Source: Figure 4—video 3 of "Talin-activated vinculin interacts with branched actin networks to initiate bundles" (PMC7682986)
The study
The authors use purified proteins, without cells, to test how full-length human vinculin, activated by a talin fragment (VBS1), interacts with actin filaments and networks.

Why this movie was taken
It is a microfluidic control experiment. Bundles were preassembled from 0.8 µM Alexa568-actin ("actin 1", cyan) with 1 µM VBS1-activated Alexa488-vinculin (green). Soluble components were washed out ("chase"), then 0.5 µM Alexa647-actin monomers ("actin 2", magenta) were injected at 25 µL/min. Imaging is by TIRF microscopy, which shows only what lies close to the glass. The opening frame, "after chase", shows actin 1 (left) and vinculin (right); later frames show actin 1 and actin 2 merged (left) and actin 2 alone (right), same field. Vinculin is not displayed in the last frame. Scale bar 2 µm. The caption says one image every 15 s; the printed clock, apparently min:s, ends at 14:55, and the frame count would fit about 5 s, so the interval is unsure. The caption also mentions branched networks, but its protocol lists only monomers.

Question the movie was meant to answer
What does newly supplied actin do over time, and how does it behave near the preassembled vinculin-decorated bundles and away from them?

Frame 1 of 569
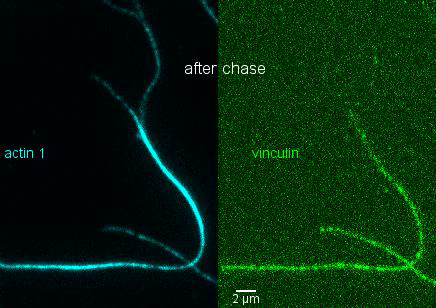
This is a cell-free system of actin filaments held together by vinculin. Free vinculin is autoinhibited, its head masking its actin-binding tail. In other work VBS1 increases the binding of full-length vinculin to filaments, and the exposed tail bundles them (PMC11532549). The coming actin 2 monomers could extend existing filament ends (normally fastest at barbed ends), nucleate new filaments, or start filaments on vinculin. Because actin 2 carries its own dye, new growth can be told apart from old.

At present the soluble proteins have been washed out and actin 2 is not displayed. The bundles persist, so enough crosslinks have outlasted the wash to hold filaments together. Actin 1 forms a bright, sharply bent bundle that splays at its upper end into two dimmer strands, one long and curved and one shorter. These are probably single filaments or thin bundles. Another thin strand crosses at the bend.

Vinculin remains in a patchy line along the bright bundle and the crossing strand, but stops near the fork: apart from one faint spot on the curved strand, both splayed strands are indistinguishable from background. Its signal does not simply follow actin amount, since the crossing strand is dim in actin yet clearly decorated. The field therefore offers vinculin-rich and vinculin-poor actin, plus bare glass, for comparison. Filament polarity cannot be read from this frame.

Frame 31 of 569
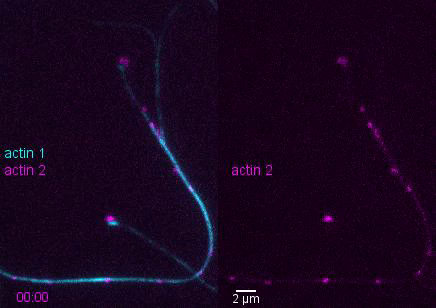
Actin 2 has already joined the preassembled structure at discrete sites, even though the clock reads 00:00. It caps the visible tips of the crossing strand and of the shorter splayed strand, as expected for monomers adding to exposed filament ends, probably barbed ones. Further spots dot the main bundle. These could be ends of staggered filaments buried inside it, or short seeds nucleated or captured there by vinculin; spots alone cannot separate these.

Vinculin density does not by itself predict the sites. The well-decorated crossing strand is capped at its tip but shows no clear actin 2 along its shaft, and the shorter splayed strand is capped although it carried almost no vinculin. The equally vinculin-poor curved strand shows no actin 2. The bare glass carries no new filaments, so spontaneous nucleation is not yet detectable.

The bundle has shifted and its upper part has straightened, probably under injection flow, but it stays intact, so its crosslinks hold. Actin 1 looks dimmer, which display scaling or bleaching could explain without disassembly.

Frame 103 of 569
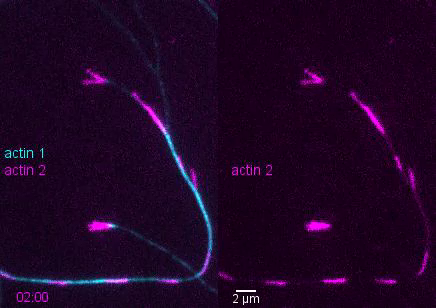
The actin 2 spots have become growing filament segments at the sites where they began. The crossing strand's cap lengthens by roughly 1.8 µm in two minutes, nearly 6 subunits per second, close to the 4–5 expected of a barbed end at 0.5 µM actin, where pointed ends should not grow (rate constants in PMC4375888). This favours elongation of pre-existing barbed ends, including staggered ends inside the bundle, over nucleation along vinculin-coated sides.

The directions show that the bundle is of mixed polarity. The inner segments on the lower bundle each keep their outer edge fixed and extend toward the bend. The outermost keeps its inner edge fixed and extends the other way, leaving the field by about 01:30. In the bend itself two segments grow toward each other and meet by about 01:20.

The crossing strand's tip repeatedly fans out and the shorter splayed strand's tip forks, so each is a thin bundle with several ends, not a single filament. The new growth swings freely and one segment peels off the bundle's side, probably because little free vinculin remains to crosslink it. Other segments stay aligned, perhaps held by retained vinculin. The curved strands and bare glass still lack clear actin 2 growth.

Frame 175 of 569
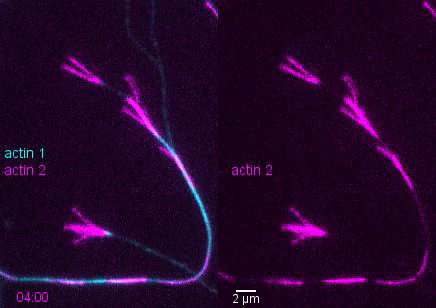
The filaments are elongating steadily from ends that already existed, rather than starting new ones. On the lower bundle, each inner actin 2 segment keeps one edge nearly fixed while the other advances about 2 µm toward the bend, and the nearest one now follows the turn and joins the actin 2 at the bend. This one-sided growth marks barbed ends. Growth on the upper part of the bundle likewise runs on toward the splayed tip, so most growing ends share one polarity, with a minority pointing the other way. The outermost segment keeps its inner edge and shows no change only because its growing end is already outside the field.

The crossing strand's cap also gains about 2 µm, roughly 6 subunits per second, so monomer supply is not yet limiting. New filaments fan apart at the tips of the crossing and shorter splayed strands and near the fork. The segment that peeled from the bundle realigned for a time, possibly recaptured by retained vinculin or pressed back by flow, though its tip juts out again by 04:00.

A well-decorated stretch of the upper bundle, about 6 µm long, still carries no actin 2 segment, so retained vinculin on filament sides is not starting filaments there. Actin 2 also appears on the strand in the far corner, probably growth entering from outside the field. The faint curved strands and bare glass still show none.

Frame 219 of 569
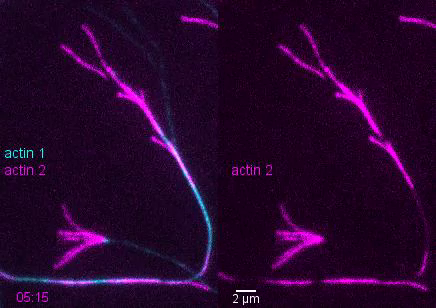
Growth continues at the same pace, but a new filament now parts company with the bundle where it turns sharply. The filament that had followed the turn until about 04:30 springs off it by 04:40 and then projects straight past, alongside the crossing strand. It keeps its length as it straightens, which fits release of stored bending better than breakage at the bend. Stiff actin resists tight curvature, and this growth probably carries too few vinculin crosslinks to be held round the turn.

The fans at the tips of the crossing strand and the shorter splayed strand lengthen by about 1–1.5 µm in 75 s, still roughly 5–7 subunits per second, so monomers are not yet limiting. Both now hold filaments close to 6 µm long, although one strand was rich in vinculin and the other nearly bare. New filaments from ends near the fork now lie along the shorter splayed strand and reach its tip cap, forming one long cap, which flow alignment or retained vinculin could explain. The side segment keeps its lower edge fixed and repeatedly peels off, so contact with the bundle is not stable recapture. The bare glass still bears no new filaments.

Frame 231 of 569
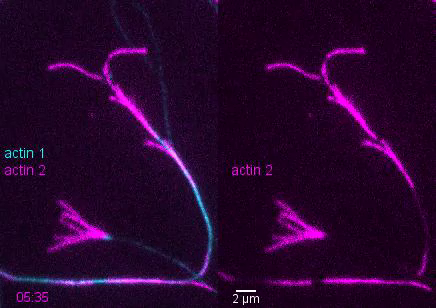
The newly grown filaments are mainly moving rather than visibly gaining length. At about 6 subunits per second, 20 s of growth adds only about 0.3 µm, which these swings hide. One filament at the tip of the shorter splayed strand pivots steadily and curls into a hook roughly 1 µm in radius, while its neighbour bows the other way. Such flexibility suits one or a few uncrosslinked filaments. The opposing directions argue against flow alone and fit thermal bending, perhaps with transient sticking to the glass.

The crossing strand's fan spreads into about five filaments, gathers into two groups, then spreads again. The side segment likewise swings out, lies flush and swings out again, so contact does not become lasting attachment. Too little vinculin is probably available on the new growth to zip it together. The older bundle and its sharp bend barely move, probably held by vinculin or by anchoring to the glass.

The corner strand swings almost out of view, so its loss is not disassembly. Bare glass still shows no new filaments.

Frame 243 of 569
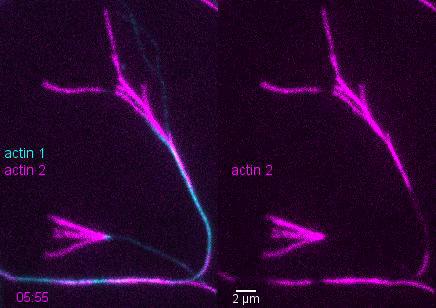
The new filaments continue to bend and swing while staying tethered, with growth over 20 s too small to separate from this motion. The hook at the tip of the shorter splayed strand opens within about 5 s and then pivots into a nearly straight filament of roughly the same length, about 6 µm, as expected for growth at about 6 subunits per second since 00:00. Its curl was therefore a reversible elastic bend, not a fixed shape or stable crosslink. Its sideways neighbour also straightens, exposing a faint, thin link back to the bundle that carries little or no actin 2. That link is probably an older actin 1 filament, which fits elongation from an existing end.

The side segment flips from one flank of the bundle to the other. Just beyond, the long cap opens into several strands, so parallel alignment there was also temporary, as expected if the new growth has few vinculin crosslinks. The crossing strand's fan keeps regrouping.

The older bundle and its bend hold. The corner strand swings back in, confirming it had not disassembled. Bare glass remains free of new filaments.

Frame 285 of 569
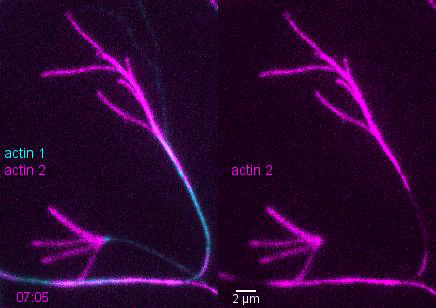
One filament from the crossing strand's fan is captured by the lower bundle. After brushing it, the filament lands at about 06:30–06:35 and stays joined for the rest of the interval, with its outer part lying along the bundle for about 3 µm, since the bundle brightens there at that moment and that part plus the free part matches the fan's length. Vinculin retained on the old bundle may be holding it, though sticking to the glass could look the same. The filament runs antiparallel to the segments growing inside this part of the bundle, so parallel polarity is not required for the contact.

Filament ends inside the bundle keep elongating. On the lower bundle, the inner edge of the outer actin 2 segment advances about 1 µm toward the bend from about 06:00 and meets the next segment by about 06:40, after which its tip can no longer be followed. On the long cap, the lower edge of actin 2 stays fixed, consistent with one-sided barbed-end growth.

Elsewhere, contacts remain temporary. Two side filaments splay from the bundle and one then folds back alongside it. They resemble branches, but probably are bundled filaments peeling apart. Bare glass still shows no nucleation.

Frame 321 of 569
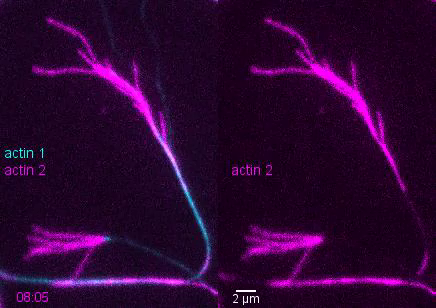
The crossing-strand filament is now joined to the lower bundle by a contact that outlasts the swings around it. For a full minute it bridges the gap while its fan neighbours repeatedly gather and spread, which favours real attachment over chance overlap. Retained vinculin is a plausible link, though sticking to the glass remains possible. The point where it leaves the bundle wanders by up to about 0.5 µm either way without a lasting shift.

The captured filament appears to have stopped growing. Its outer end stays within about 0.1 µm of the same place on the bundle for the whole minute, while the free fan filaments lengthen by about 0.9 µm, still 5–6 subunits per second. In other work, complexes of talin and unlocked vinculin capture filaments and transiently cap their barbed ends (PMC11532549), so capping is one guess; a tip blocked or hidden on the bundle is another.

Along the long cap, side filaments splay to both flanks and some fold back. As they part, the actin 1 core shows between them, supporting peeling filaments over branches. The cap's lower edge stays put, again fitting one-sided growth.

The curved strands still gain no visible actin 2. A faint actin 2 speck appears off the bundle, but it wanders without lengthening, more like a drifting short filament or aggregate than clear nucleation.

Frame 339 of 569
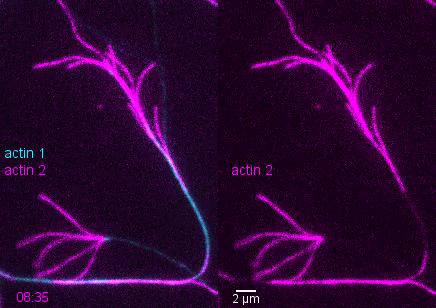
The new filaments on the crossing strand splay widely and show that they grew as a matched set. The fan opens into five filaments sharing one root at the actin 1 tip. The four free ones are each roughly 7–9 µm long, close to the 8 µm expected from about 6 subunits per second since 00:00. Similar lengths and a common root point to clustered pre-existing ends that began elongating together, rather than later nucleation or side branching.

The bridging filament stays attached to the lower bundle while its neighbours swing, and now bows between its two ends. That slack argues against flow simply pressing it there. A second fan filament just reaches the bundle, too recently to call captured.

The long cap opens into about seven filaments, partly regroups and splays again. Their staggered roots fit staggered ends, and their brief contacts again suggest scarce crosslinking on the new growth. Growth of about 0.5 µm is hidden by this motion. The off-bundle speck still does not lengthen, so nucleation away from bundles remains undetected.

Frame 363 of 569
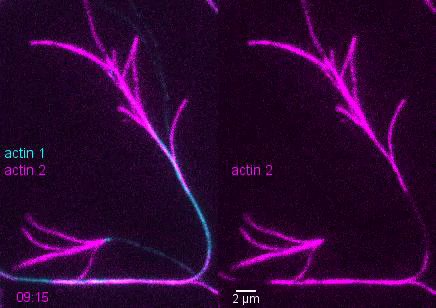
The new filaments keep peeling apart and re-gathering, while the one established bridge holds. The second fan filament leaves the lower bundle within about 5 s, so that touch was not capture, but the bridging filament stays joined at nearly the same point while its neighbours sweep past. Some free fan filaments end up lying together, but earlier pairings like this did not last.

Along the long cap, two side filaments repeatedly open like a V from nearly the same level. The strand between them is then almost pure actin 1 until further actin 2 begins higher up. Much of the lower cap is therefore new actin lying beside old actin, growing from staggered ends. One side filament gains very roughly 0.7–1 µm, compatible with continued elongation plus a little peeling.

The off-bundle speck is lost from view once a swinging side filament reaches it, so it may have stuck there or drifted out of TIRF range. Bare glass still shows no nucleation.

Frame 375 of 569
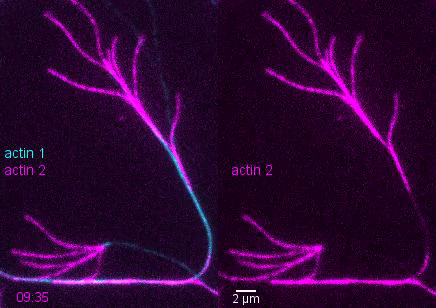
A second filament from the crossing strand's fan is captured by the old bundle, and this time the zipping can be followed. At 09:20 its outer part settles on a stretch of bundle that carried no actin 2, and over the next 15 s the contact spreads about 2 µm toward the fan's root, far too fast for polymerization. The first bridging filament also zips further: its junction moves about 1 µm toward the bend and stays there. Such side-to-side closure suits several links made in turn, perhaps through retained vinculin, though glass sticking is not excluded.

On the long cap, contacts between new filaments remain reversible; growth over 20 s (about 0.3 µm) is too small to separate from this motion. The thick arm at its end opens into two filaments that then stay apart, so its thickness came from temporary pairing. Lower down, a side filament exposes a much longer free part within about 5 s, so it peels rather than grows. It then folds back and lies flush with the bundle, as expected with few crosslinks.

The off-bundle speck reappears once the side filament moves away, so it was probably hidden, not lost. It wanders without lengthening, and the bare glass still shows no clear nucleation.

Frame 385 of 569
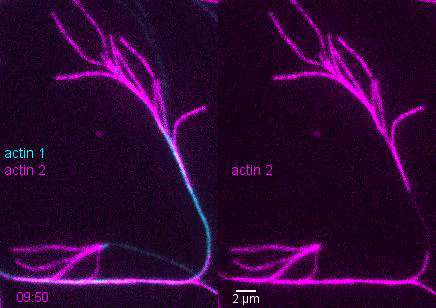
The second fan filament stays attached to the lower bundle throughout, and another joins it. Its contact holds in every image from 09:35, a neighbour's tip lands at 09:45, and by 09:50 the two lie together as a thicker bridge. The first bridging filament keeps its junction. The old bundle, where vinculin was retained, thus holds new filaments more firmly than they hold each other, although vinculin itself is not imaged here.

Elsewhere the new filaments keep swinging and re-pairing on roots that hardly move; 15 s of elongation (about 0.25 µm) is lost in this motion. The lowest side filament turns from lying nearly along the bundle to pointing sharply outward within about 5 s, bending close to its base, so the filament remains anchored there while the rest is free. Higher on the long cap, one side filament folds toward its neighbours and swings out again. By 09:50 the cap bows and several strands split from its opposite flank, some rooted well below their earlier apparent branch points. That supports peeling rather than side branching.

The off-bundle speck drifts more than 2 µm without lengthening, so it is mobile, not a growing nucleus; bare glass still shows no clear nucleation.

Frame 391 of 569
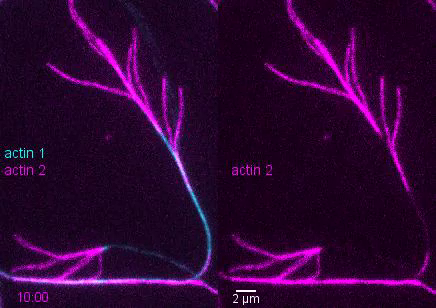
The new filaments are peeling and re-pairing on the bundle, because elongation at about 6 subunits per second would add under 0.2 µm in these 10 s. On the long cap, the outward-facing side filament gains nearly 3 µm of free length within 5 s as its apparent root slides about 2 µm down toward older actin. Polymerization cannot do this, and a true side branch would not normally move its origin, so the filament unzipped from its neighbours.

Nearer the bend, the sharply bent filament relaxes to lie almost along the cap. A second one frees itself next to it, exposing the actin 1 core and re-forming the V seen earlier. By 10:00 the strands at the cap's far end gather into a thick arm, again probably only temporarily.

The first bridging filament keeps its junction, and the thicker bridge stays attached at nearly the same place, now well after its first filament landed, so this too is capture and not a passing touch. The two other fan filaments swing apart. The speck still drifts without lengthening, and bare glass shows no nucleation.

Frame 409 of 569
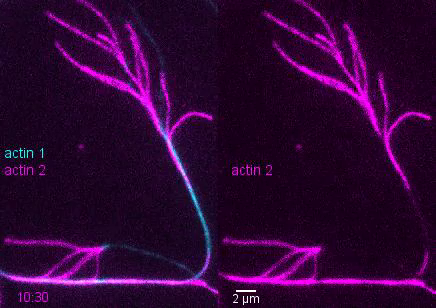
The new filaments of the long cap come apart widely while the crossing strand's fan gains firmer attachments to the old bundle. The cap's thick arm opens within about 5 s into roughly eight filaments, confirming temporary pairing. They then regroup and re-splay in changing combinations, as expected with few crosslinks. Elongation at about 6 subunits per second would add only 0.5 µm in these 30 s, which this motion hides.

Nearer the bend, one filament of the V swings sharply outward between 10:20 and 10:25 and stays arched at 10:30. Its length remains near 6 µm, so it bends rather than grows, perhaps after its tip briefly stuck to the glass.

The first bridging filament keeps its junction, and the thicker bridge holds for more than a minute after its first filament landed; retained vinculin is a plausible link. A further fan filament reaches the bundle beyond the thick bridge, so at 10:30 three attached strands and one free filament can be told apart. Along the bundle, the front of the captured growth moves outward past the place where it landed, so at least one captured filament is still elongating. The speck drifts almost 3 µm without lengthening, and bare glass still shows no nucleation.

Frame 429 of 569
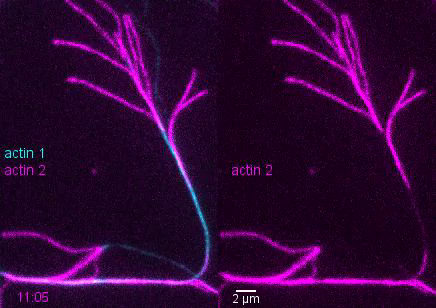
Most of the fan on the crossing strand is now tied to the old bundle. The first bridging filament, thin and nearest the fan's root, holds for the whole 35 s, even when it bows slack at 11:05. The separate strand that reached the bundle farther out draws in beside the thick bridge by 10:40, parts from it at 11:00 and merges again, without letting go of the bundle. The thick bridge therefore probably holds three filaments, and only one of the five seen earlier still swings free. Captures by retained vinculin remain plausible, though sticking to the glass could also hold these points.

On the long cap, contacts stay reversible. The arched filament straightens by 10:40 with no obvious gain in length, so its arch was elastic. It and its V partner then come together along roughly their first 3 µm by 11:05, turning the V into a Y that could be mistaken for a branch. On the other flank, a filament's root drops 2–3 µm within 5 s, again peeling.

The cap's lower edge stays fixed. Expected growth of about 0.6 µm is hidden by motion. The speck still only drifts, and bare glass shows no nucleation.

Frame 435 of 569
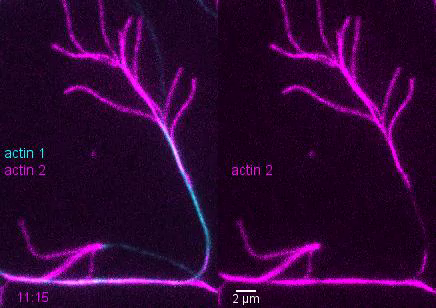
The new filaments are still elongating from ends present at the start, while their loose contacts keep unzipping and re-forming. One free filament on the crossing strand now bends back fully into view, and it measures about 10.6 µm from the actin 1 tip. About 6 subunits per second since 00:00 predicts 11 µm, so monomer supply has probably not become limiting.

The Y on the long cap opens to near its base by 11:10 and remains two filaments at 11:15, confirming that its stem was temporary pairing and not a branch. On the opposite flank, filaments fold together along roughly 3.5 µm and then diverge, producing a new branch-like shape by the same reversible contact.

The bridges to the old bundle hold, although the thick junction slides about 1 µm outward, perhaps as retained vinculin links or weak contacts release locally. The thin contact stays. The speck only wanders, and bare glass shows no nucleation.

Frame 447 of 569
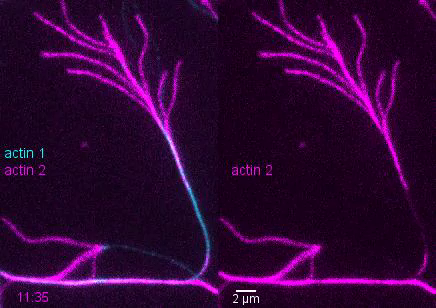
The new filaments of the long cap keep separating and rejoining, now showing clearly that the cap contains at least two sets grown from different ends. At 11:20 and 11:25 the V pair carries the lower actin 2 away from the rest, leaving a stretch of actin 1 core nearly bare until the upper set begins. By 11:35 the pair lies close again and the cap looks continuous. This fits staggered old ends and argues against side branching.

At 11:30 the outer V filament arches outward, with its free part starting lower on the bundle, then straightens within about 5 s: elastic bending with brief peeling. The lower edge stays fixed, and the expected growth of 0.3 µm is hidden.

On the fan, the thick bridge briefly opens into separate strands at 11:20, confirming that it holds several filaments, and its junction ends about 1 µm closer to the bend, reversing the earlier slide. Attachment there is therefore persistent while its edge shifts back and forth, perhaps as several weak vinculin contacts open and close. The thin bridge holds. Bare glass still shows no nucleation.

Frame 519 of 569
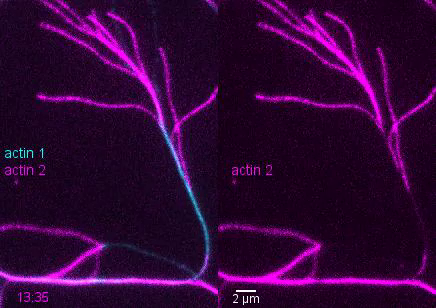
The new filaments are still elongating, and the long cap now separates clearly into two sets rooted at different old ends. By 13:35 the V pair has unzipped down to the fixed lower edge of actin 2, leaving bare actin 1 core up to where the upper set begins. One filament of that set has also peeled almost to its root, exposing about 13 µm. The V filament still fully in view is roughly 14 µm long. About 6 subunits per second since 00:00 predicts 13 µm, so monomer supply has not noticeably run down.

The V filaments cross, enclose a loop, close up and reopen it. These are reversible contacts, as expected with scarce vinculin on new growth, and argue further against branching.

The thick bridge parts into separate strands around 12:35–12:55, then gathers again while staying attached to the old bundle. The thin bridge bows slack but holds, consistent with retained vinculin or glass anchoring. The speck only drifts, and bare glass shows no nucleation.

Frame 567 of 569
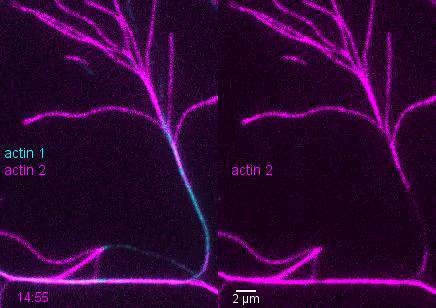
The new filaments are still elongating from the original actin 1 ends almost 15 minutes after the first timed image. The side filament facing the fan gains roughly 1.5–2 µm in 80 s with little change at its root. The upright V filament measures about 16 µm from the fixed lower edge, slightly more than 6 subunits per second predicts, so monomer supply is still not limiting.

The V pair keeps sliding into and out of contact, ending zipped along about 5 µm and looking like a branch again. On the fan, the thick bridge splits around 14:00 and regathers, yet it and the thin bridge stay joined to the old bundle. Retained vinculin could hold them, though this movie cannot exclude sticking to the glass.

A short filament part actin 2 and part actin 1 comes into view beside the long cap at 14:35 and drifts clear of it by 14:50. Because it arrives from the cap or from beyond the field, already carrying old actin, it is probably a loose actin 1 filament extended by actin 2 and perhaps only partly within TIRF range, rather than a new nucleus. The glass still shows no clear nucleation.

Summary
VBS1-activated vinculin holds actin 1 filaments in a bundle that survives the wash, while actin 2 marks later growth. By 00:00 actin 2 already sits at visible tips and at discrete sites inside the bundle. These lengthen steadily, each keeping one edge fixed while the other advances at about 5–6 subunits per second by the printed clock. Barbed ends at 0.5 µM actin should add 4–5 per second and pointed ends none (rate constants in PMC4375888). Growth runs both ways along the bundle, so its polarity is mixed. The longest filaments reach about 16 µm with no clear slowing.

The new growth fans out, peels off and folds back within seconds, probably because washed-out vinculin cannot crosslink it. At about 04:40 a new filament springs off the sharp bend. Fan filaments are then captured by the old bundle, one at about 06:35, a second by zipping from 09:20, and more by about 10:35, leaving one of five free. These bridges last to the end. The old bundle stays intact, held by vinculin, glass contacts or both.

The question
Partly answered. Near the bundles, new actin mainly extends existing ends, including staggered internal ones, and some of it is captured by the old bundle (frames 31, 103, 175, 285, 375, 429, 567). Contacts between new filaments are reversible, and branch-like shapes unzip (frames 391, 435, 519). A vinculin-rich stretch of bundle about 6 µm long never gains an actin 2 segment, and the vinculin-rich crossing tip and the vinculin-poor splayed tip produce filaments of similar length. This argues against frequent nucleation on vinculin-coated sides, in line with the negligible nucleation by full-length vinculin elsewhere (PMC11532549). Away from bundles, no filament clearly nucleates; a speck drifts without lengthening, and the short filament near the end carries old actin 1. Vinculin's role in the bridges stays open: it is not imaged during growth, vinculin-free bundles are not shown, and glass sticking could explain them. Seeds made before 00:00 also cannot be excluded.

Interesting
1. Barbed ends inside the bundle grow at about the rate of free ends, in both directions; at the bend two fronts meet by about 01:20. Vinculin therefore neither blocks these ends lastingly nor needs parallel filaments. I am confident of the directions. Test: vary vinculin density and mark polarity with labelled barbed-end cappers.

2. The first captured filament keeps its outer end at one place for about three minutes while free neighbours grow by more than 2 µm, yet growth captured later continues outward. Capping by retained vinculin is possible, since talin–vinculin complexes can capture and transiently cap filaments (PMC11532549), but a blocked tip could look the same. I am fairly sure of the arrest, not of its cause. Test: image vinculin at captured tips and follow many captures.

3. Contacts with the old bundle last, and can zip 2 µm in 15 s, whereas new filaments never stay paired. In another movie of this study, with soluble vinculin present, the two arms of a looped filament zip and stay closed. Retained vinculin may thus let a bundle recruit filaments. I am moderately confident. Test: bleach or track vinculin at junctions, add vinculin back, and use another crosslinker or a bundling-deficient vinculin.

